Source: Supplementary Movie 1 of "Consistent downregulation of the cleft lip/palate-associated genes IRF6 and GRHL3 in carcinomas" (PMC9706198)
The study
The authors ask what two transcription factors, IRF6 and GRHL3, do in human carcinomas. They compare their levels in normal and cancer cells, then use lentivirus to overexpress either one in cancer cell lines and test growth, marker expression, migration and differentiation.

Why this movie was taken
It is the control in a set of three scratch assays; the other two show cells overexpressing IRF6 or GRHL3. The cells are SCC-68, a human oral squamous cell carcinoma line, transduced with empty vector. A confluent monolayer in a 96-well plate was scratched with a 20 µl pipette tip, washed with PBS and given fresh medium. Single panel, greyscale transmitted-light images from an IncuCyte S3, with no fluorescent marker shown. Six frames, at 0, 2, 4, 6, 8 and 10 h after scratching (clock printed bottom right). Scale bar 600 µm; printed field 1.46 x 1.97 mm.

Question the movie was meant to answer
How do the control cells bordering the cell-free gap behave over 10 h, and how does the gap change, if at all?

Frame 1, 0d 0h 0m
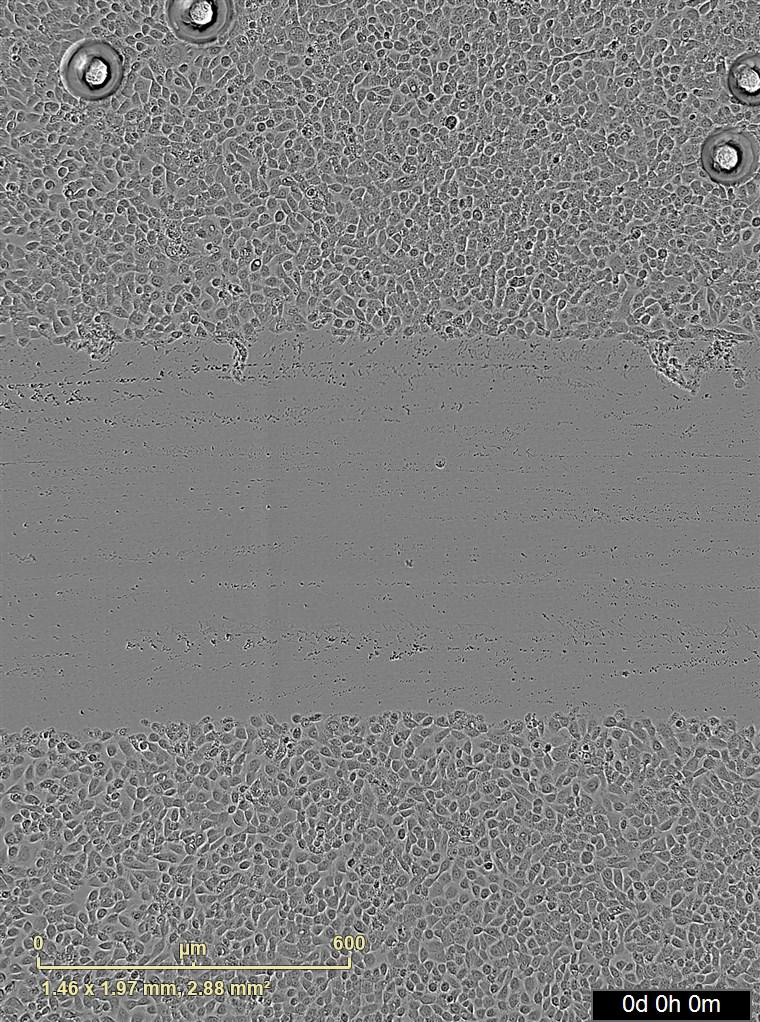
SCC-68 cells, an oral squamous carcinoma line carrying only the empty vector, form an epithelial sheet in which each cell is held by its neighbours and attached to the substrate. The sheet is confluent on both sides of the wound, with tightly packed polygonal cells, visible nuclei and nucleoli, and a few rounded, dense cells that could be mitotic or dying.

The pipette tip has removed a band of cells roughly 0.7 mm wide, giving the border cells a free side. In other epithelia, losing neighbours on one side, together with signals from damaged cells such as ATP, calcium waves and EGF receptor ligands, activates Rac-driven actin assembly. Border cells then extend lamellipodia, grip the matrix through integrins and pull on followers through cadherin junctions. This control will show how far the cells do so without added IRF6 or GRHL3.

At time zero that response has not visibly begun. The margins are abrupt, and most border cells are as compact as those behind them, without broad lamellae reaching into the gap. Crumpled tags of torn sheet hang from one margin, and streaks parallel to the scratch are probably cell or matrix remnants or scored plastic. The gap is otherwise almost empty, so early closure would have to come from the margins.

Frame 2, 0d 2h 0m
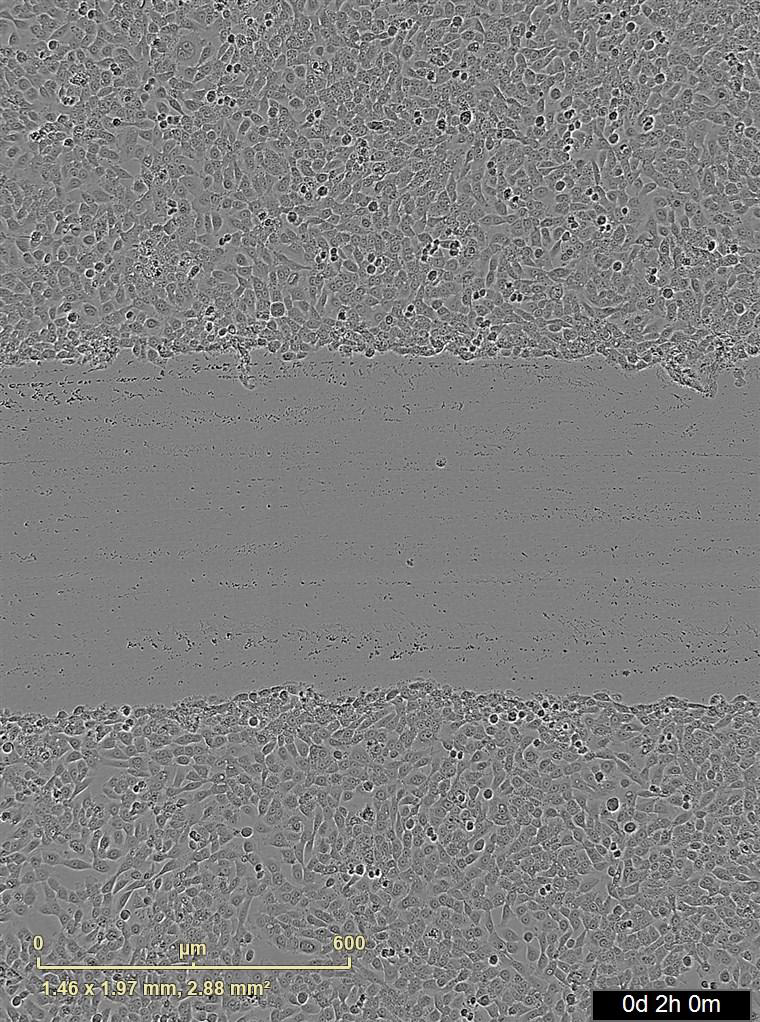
The border cells have begun to close the wound while still joined to the sheet. Both margins have advanced by roughly 30-45 µm against fixed debris, narrowing the gap by about a tenth. The scattered remnants in the gap have not grown into colonies, so closure comes from the margins, as expected.

The advancing front is compact and fairly smooth, crowded with small cells and granular material. Some border cells are drawn out along the edge, as tension along it would do, and parts of the lower front carry a thin ruffled fringe, probably short lamellae. There are no fingers or broad lamellae, so both crawling and edge tension remain possible. The sheet has begun to engulf the base of the torn tag, whose tip has barely moved.

Farther back, many cells have flattened or elongated, opening thin, smooth patches between them. This spreading reaches more than half a millimetre from the wound with no visible fade, so it is probably not only a pull from the edge; washing and fresh medium could have relaxed the whole sheet. Such spreading may still help feed the crowded edge. Rounded, dark cells, often paired or clustered, are about twice as frequent as before. They may be dividing, dying or loosely attached, so proliferation cannot be inferred from them.

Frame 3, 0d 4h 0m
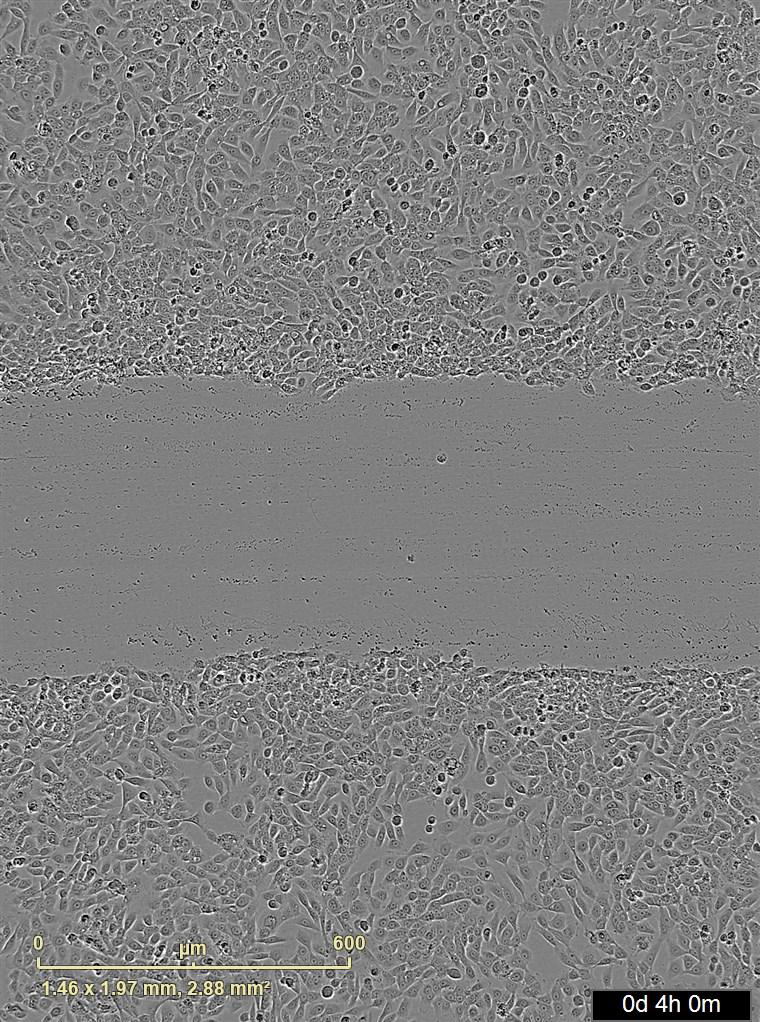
The sheet is closing the wound faster. Measured against fixed debris, each margin has moved about 50-60 µm in 2 h, compared with 30-50 µm before, leaving a gap of roughly 0.55 mm. This fits border cells having completed their switch to migration, which typically takes a few hours. Both fronts remain continuous, with only a few single cells protruding. They have passed over the nearest scratch streaks, so these remnants do not stop them, and the torn tag has been overtaken or absorbed.

The density gradient has sharpened. Border cells stay small and packed in a band several cells deep, while cells behind are more elongated and separated by wider thin patches, which could be flat lamellae or bare substrate. In many epithelia, leaders are the most spread cells. The reverse here suggests that followers crawl forward and pile up behind a slower edge, thinning the interior. Division could add cells, but redistribution seems the better explanation over 4 h.

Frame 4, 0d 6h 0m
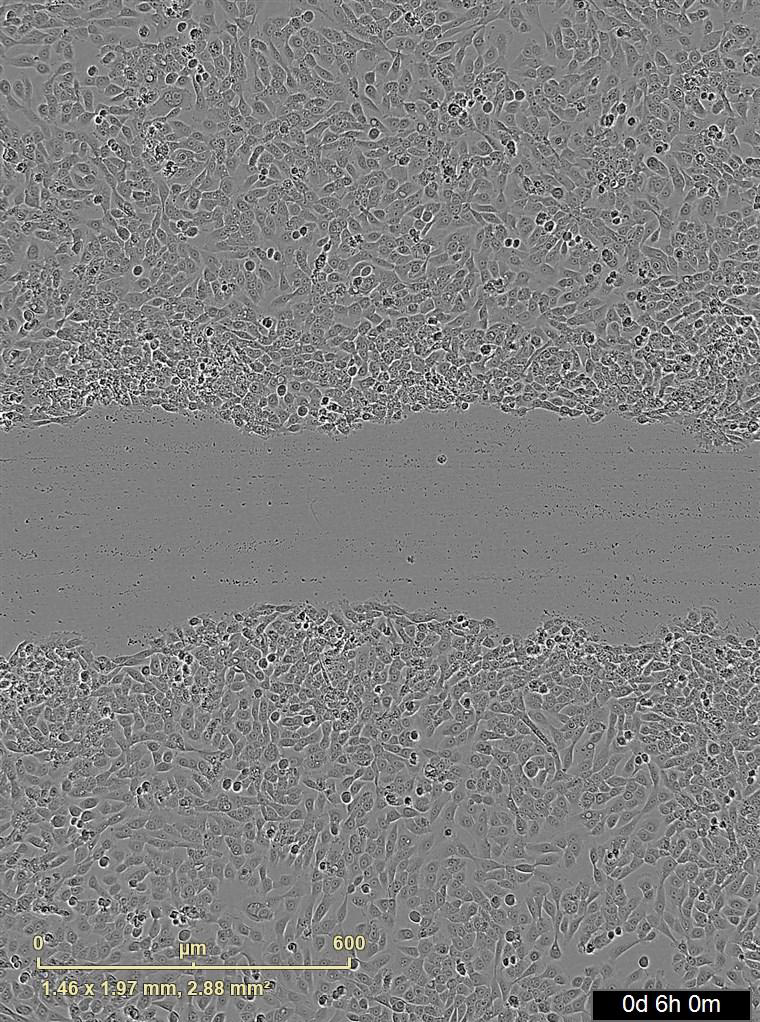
The sheet is still accelerating and remains cohesive. Each margin has advanced by about 65-70 µm on average in 2 h, with local values from about 40 to 95 µm, leaving a gap of about 0.4 mm, little more than half its starting width. The fronts have also become wavy. Where the lower front bulges, cells have overrun the debris row that lay ahead of them; this stretch was already ahead at 2 and 4 h, so its lead has lasted. Beside the bulge, border cells in a notch are drawn out along the edge. That shape would fit tension in a shared actin cable, but stretching between faster neighbours could also explain it. A thin, ruffled fringe on some lobes is probably lamella, so border cells likely crawl as well.

The crowded band behind both fronts has deepened, supporting the idea that followers feed the edge. Farther back, the large thin patch near the lower margin has been filled or displaced while others have opened, so cells are rearranging as they flow. Thin areas together have also increased, nearly all of them well behind the edge, so the interior is thinning overall. Division may contribute, but paired round cells alone do not show it.

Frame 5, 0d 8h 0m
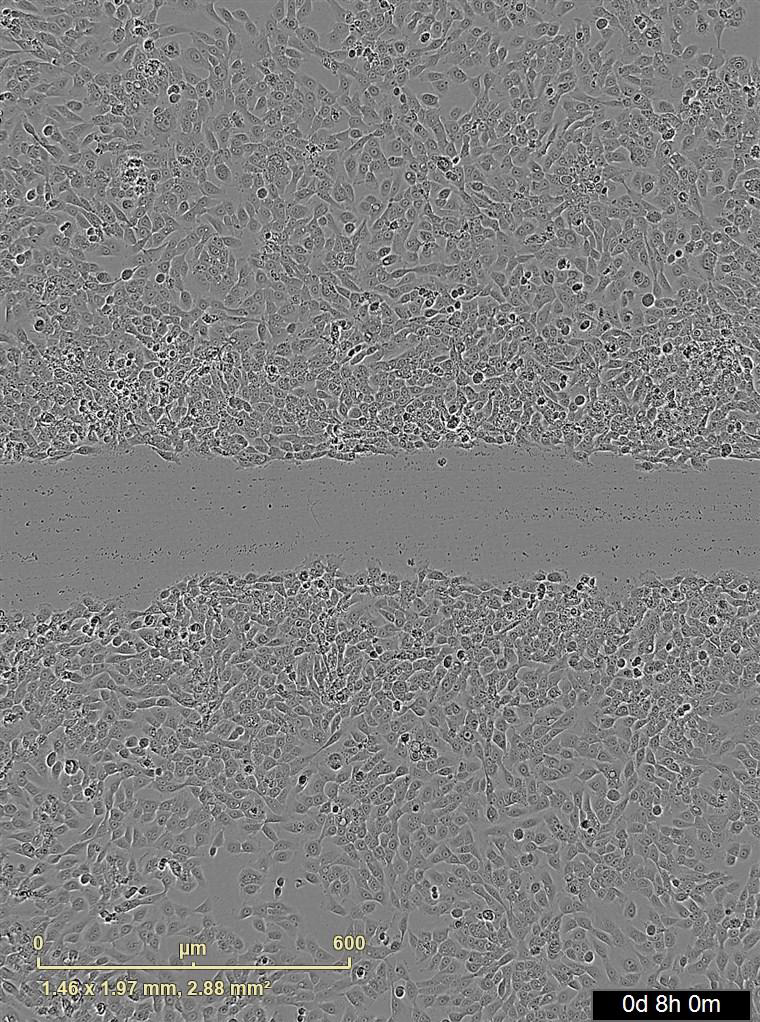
The sheet keeps closing the wound, now slightly faster than before. Against fixed debris, the upper margin has advanced about 60 µm and the lower about 85 µm, leaving a gap of about 0.24 mm, around a third of its original width. The fronts have not met, so contact has not yet stopped them.

Border cells on much of the lower front carry thin, ruffled fans spread into the gap, probably lamellae, so crawling by the edge cells is now easier to see. On the upper front, smooth concave arcs run between small protruding groups, a shape that would fit tension along the edge, with or without an actin cable. Both behaviours may act at once: in other epithelia, convex edges tend to crawl and concave edges to close like a purse string (PMC12527913).

The upper front has straightened. Its most advanced lobe has gained only about 30-40 µm, while recessed cells beside it have moved about twice as far. Shared tension could produce such levelling, but the lower front has levelled little: one recess has caught up, its bulge still leads slightly, and the notch still lags with the sheet beside it. Any coupling is therefore only partial.

The crowded band has deepened further, while thin patches far behind it have grown. This supports supply from the interior. The lone round cell in the gap has neither spread nor moved.

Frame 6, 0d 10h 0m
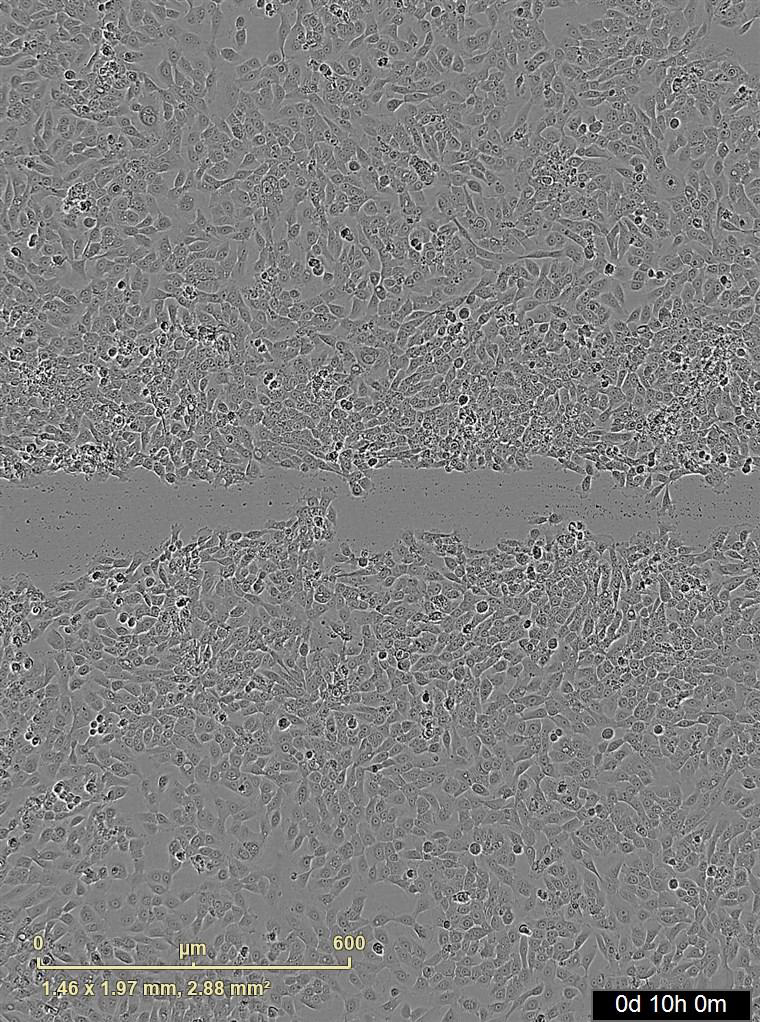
The sheet is still closing the wound, but less evenly and probably more slowly. The average gap is now about 0.13 mm, nearly a fifth of its original width. The two margins together gained about 100-130 µm, against about 150 µm before. The fronts still do not meet, so contact between them cannot explain the slowing.

A granular lobe has surged more than 100 µm from the stretch of lower front that has run ahead, by varying amounts, since 2 h. It now lies about 40 µm from a small cluster protruding from the upper front, while the lagging end of the lower front still leaves about 0.2 mm uncovered. Leading stretches can therefore last here, despite any tension shared along the edge.

The edge has also loosened. Fan-shaped, ruffled lamellae spread from the lobe and other border cells, showing that they crawl. Spindle-shaped cells reach out from the upper front, one coming within about 40 µm of a lamella opposite. Ahead of the lower front lies a pair of cells with no clear link to the sheet, probably the pair that sat on its edge at 8 h. Nearly all other cells remain joined.

Many cells behind the lower front are drawn out toward the gap, consistent with followers streaming into the edge. Without added IRF6 or GRHL3, then, these cells nearly close the wound within 10 h, mainly by collective migration, with any contribution from division unresolved.

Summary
SCC-68 cells close the wound as a cohesive sheet. Border cells advance while joined to neighbours, and cells behind them appear to stream into the edge. At 0 h the margins were abrupt and the gap was about 0.7 mm wide. By 2 h both fronts had moved 30-45 µm, and interior cells had begun to flatten and separate across the whole field. Advance quickened to about 50-60 µm per margin by 4 h and 65-70 µm by 6 h. By 8 h the upper margin had gained about 60 µm and the lower about 85 µm; by 10 h the rate had fallen to about 100-130 µm for both together. The gap shrank to about 0.55, 0.4, 0.24 and 0.13 mm.

A crowded band deepened behind each front as thin patches opened farther back, so forward redistribution probably supplies the edge. From 6 h the fronts became wavy. The upper one straightened by 8 h, but the lower kept a leading bulge and a lagging end, and at 10 h one lobe surged. Ruffled fringes suggest crawling from early on, and broad lamellae show it by 10 h. How much pushing from behind or cable tension adds cannot be separated here.

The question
Control border cells migrate into the gap from both sides, mostly as continuous fronts, with a few protruding or separated cells at 10 h. The gap narrows by about four-fifths in 10 h without closing. The movie answers this clearly for average behaviour: 0 and 2 h show the onset, 6 and 8 h the sustained advance, and 10 h the uneven, nearly closed state. It answers mechanism only partly, because frames 2 h apart in one field cannot follow individual cells or measure division, and the late slowing rests on a single interval. In the companion movies, with similar starting gaps, about a third (IRF6) and just over half (GRHL3) of the gap remains at 10 h, so the control closes faster; replicates are still needed to judge that difference.

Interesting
First, the edge looks more crowded than the interior, whereas in HaCaT keratinocyte sheets, for example, edge cells are larger than those in the bulk (PMC6764804). Followers may move faster than border cells, division may be concentrated there, or granular debris may gather there. I am confident of the gradient in appearance, less so of its cause. Nuclear tracking, traction microscopy and a division blocker such as mitomycin C could separate these.

Second, rounded, dark cells become about twice as frequent between 0 and 2 h, just as the interior flattens far from the wound, and both changes also appear in the companion movies. Washing or medium change may therefore contribute alongside wounding, through death, detachment or mitotic rounding; focus could alter their contrast. The increase is fairly clear, its meaning uncertain. Caspase and phospho-histone H3 reporters, with a washed but unscratched control, would test it.

Third, one end of the lower front falls steadily behind, from about 25 µm behind the rest at 0 h to more than 80 µm at 10 h, while a nearby stretch leads from 2 h on. Starting shape explains part of this; local differences in cell state, substrate damage or cell supply could explain the rest. The pattern is clear, but only one such pair is seen. Live actin and E-cadherin imaging, laser cuts along the edge and wounds without substrate damage could distinguish them.

